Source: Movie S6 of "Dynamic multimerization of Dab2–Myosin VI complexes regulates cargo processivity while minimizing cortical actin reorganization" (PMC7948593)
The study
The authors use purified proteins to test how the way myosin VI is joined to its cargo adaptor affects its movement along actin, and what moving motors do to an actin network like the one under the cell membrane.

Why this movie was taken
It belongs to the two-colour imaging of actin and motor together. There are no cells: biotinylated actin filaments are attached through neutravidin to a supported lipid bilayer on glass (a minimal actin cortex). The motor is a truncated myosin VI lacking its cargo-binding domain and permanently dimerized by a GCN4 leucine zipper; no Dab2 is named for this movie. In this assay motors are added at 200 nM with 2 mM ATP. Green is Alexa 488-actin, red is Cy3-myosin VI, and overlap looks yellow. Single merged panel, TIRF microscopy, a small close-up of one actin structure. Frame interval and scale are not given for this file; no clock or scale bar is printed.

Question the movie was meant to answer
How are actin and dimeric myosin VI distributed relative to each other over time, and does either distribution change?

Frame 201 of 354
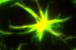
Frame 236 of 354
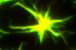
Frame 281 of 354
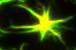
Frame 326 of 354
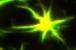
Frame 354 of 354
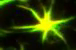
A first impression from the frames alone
Motor-to-actin ratio changes at the kink, as if the arm were two different bundles spliced together. Late in the movie the outer segment of this arm is dim but relatively rich in myosin VI, while the thicker segment between kink and core is relatively actin-rich. The change of composition lies close to the bend that sharpens by frame 354. The notes treat the arm as one bundle that bowed and kinked. A step in composition at the kink instead suggests an overlap joint between a thin, motor-decorated outer filament and a thicker inner bundle, perhaps of different polarity or packing. Seen: the ratio difference and the kink. Inferred: the splice. It also runs against simple inward walking, which should deplete the outer part of motor.

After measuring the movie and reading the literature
Actin thins faster than motor on aster arm
In one arm of one motor-driven actin star, the thin outer part lost about 30% of its actin signal but only 12-15% of its motor signal, so it became relatively motor-rich; the change was not shown to be locked to the place where the arm bends.

The deciding test came out against the reader's strongest claim: the motor/actin ratio does not form a step that tracks the kink. Raw channels, polarity labels and a second two-colour dimer aster are unavailable, so the cause is untested. Everything below concerns 1 of 3 arms in one aster.

Myosin VI dimers gather a membrane-bound actin sheet into asters. Late in this movie one arm has a dim, yellow-orange outer part and a bright, greener inner part. The difference is real in the displayed pixels. The background-corrected motor/actin ratio of the outer part rose from 0.66 to 0.85, while the inner part stayed near 0.7. Outer actin fell 30% and outer motor 12-15%, with whole-field actin stable: the segment is not gaining motor, it is losing actin faster. The left arm's ratio fell slightly. The right arm's rose from 0.61 to 0.74, but while it gained both actin and motor; only the upper arm combines a rise with actin loss.

The movie is tiny, with half-resolution, block-compressed colour. In 16 re-encoded constant-ratio movies none gave the spatial contrast (maximum +0.03 late, real +0.16), although the ratio could drift in time by +0.10, against a real +0.19. A planted step was recovered at moderate compression and nearly lost at the heaviest. The contrast survives the refresh at frame 301, and Fig. 6B at 300 s looks the same by eye.

The actin thickness step existed by frame 190, long before a sharp bend, and slid inward by about 8 px. Across it the early inner side was equal or slightly more motor-rich, opposite to the late pattern. The ratio change began near frame 255-265 and stayed at x=26-28 until frame 345 while the actin step went on to 33; in 322-345 the profile dips and rises again rather than stepping once. Bend, actin step and ratio change meet only in the last frames. A thin/thick joint is therefore supported; a splice of two differently composed bundles is not, and polarity was not tested.

My reading, a little under even odds, is that thick actin moved inward and the outer part thinned faster in actin than in motor. Filament withdrawal, motor retention and stiffness-guided bending are inference. Rivals are a motor-rich filament joining the arm, residual compression error and lifting from the evanescent field.

The paper describes and plots only the core. The nearest paper opened, Vogel 2013, shows myosin II buckling and compacting membrane-bound actin. What is left as new is one local ratio change, which no other movie here can test.

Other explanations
1. Splice of two bundles differing in composition, polarity or packing (about 15% as stated). For: abrupt actin step, close to the bend at the end. Against: in 190-249, across the same actin step, the inner side was equal or slightly MORE motor-rich (best-fit 0.54-0.63 outside, 0.65-0.72 inside), the opposite of the late contrast; the ratio edge did not follow the actin step. Polarity and packing are untested.

2. A motor-rich filament joining the outer segment near frame 255 (about 15%). For: brownish faint filaments above the arm from frame 252. Against: outer red does not rise; it stays 90-101, then falls to 86.

3. Colour compression, registration or background producing most of the effect (about 20%). For: block edges at x=16 and 32, ratio transition beside a 4/8-px block edge, red colour-difference near zero on the outer arm; null drift in time up to +0.10; a planted step nearly lost at the heaviest compression. Against: 0 of 16 null movies gave the spatial contrast; it survives the frame-301 refresh; the Fig. 6B 300-s merge looks the same by eye.

4. Lifting out of the TIRF field or bleaching (about 5%). By hand estimate (not a tool result), lifting that dims green 25-30% would raise R/G only about 4-5%. Whole-field green is stable and whole-field R/G rises only about 6%.

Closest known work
Nearest: PMC3545444 (Vogel 2013, opened, passages read): myosin II filaments on a membrane-bound minimal cortex buckle, break and compact actin into foci. Same: motor-driven bending and compaction of membrane-bound actin. Differs: myosin II at low ATP, single filaments; no motor/actin ratio along an aster arm in the passages read. Left as new: only the local motor/actin ratio change in one arm.

PMC7948593 (source, opened): same aster, motor and actin accumulate together in the core; arms not analysed.

PMC7846802 (opened, passages read): contraction and nicking within myosin II bundles; growing actin, no composition change at a kink in the passages read.

PMC3388086 (opened, passages read): contraction of crosslinked actin/myosin II gels; no arm-level composition in the passages read.

PMC6615854 (not opened, abstract opening only): simulated bundle transformations; a lead only. Reymann et al., cited by the source for myosin VI on micropatterns, was not found in the searches and not read.

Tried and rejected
Perpendicular profiles gave unusable background near the core and an unreliable kink position. The first column kymograph lost the arm in some early windows, so a re-anchored ridge was used. Local channel cross-correlation flipped sign after frame 260 on this arm while the whole-field offset stayed about (0.4, 0.3) px; read as local content, not proven. Compression as sole cause of the spatial contrast was not upheld (0 of 16), but it can drift the outer ratio by up to 0.10. A simple dim-means-redder rule was rejected: elsewhere R/G is flat or rises with brightness. My earlier statements that the left and right arms both lack a ratio rise, and that a pre-existing composition difference is excluded, were too strong and are corrected here. S4 arms also bend but were not measured.

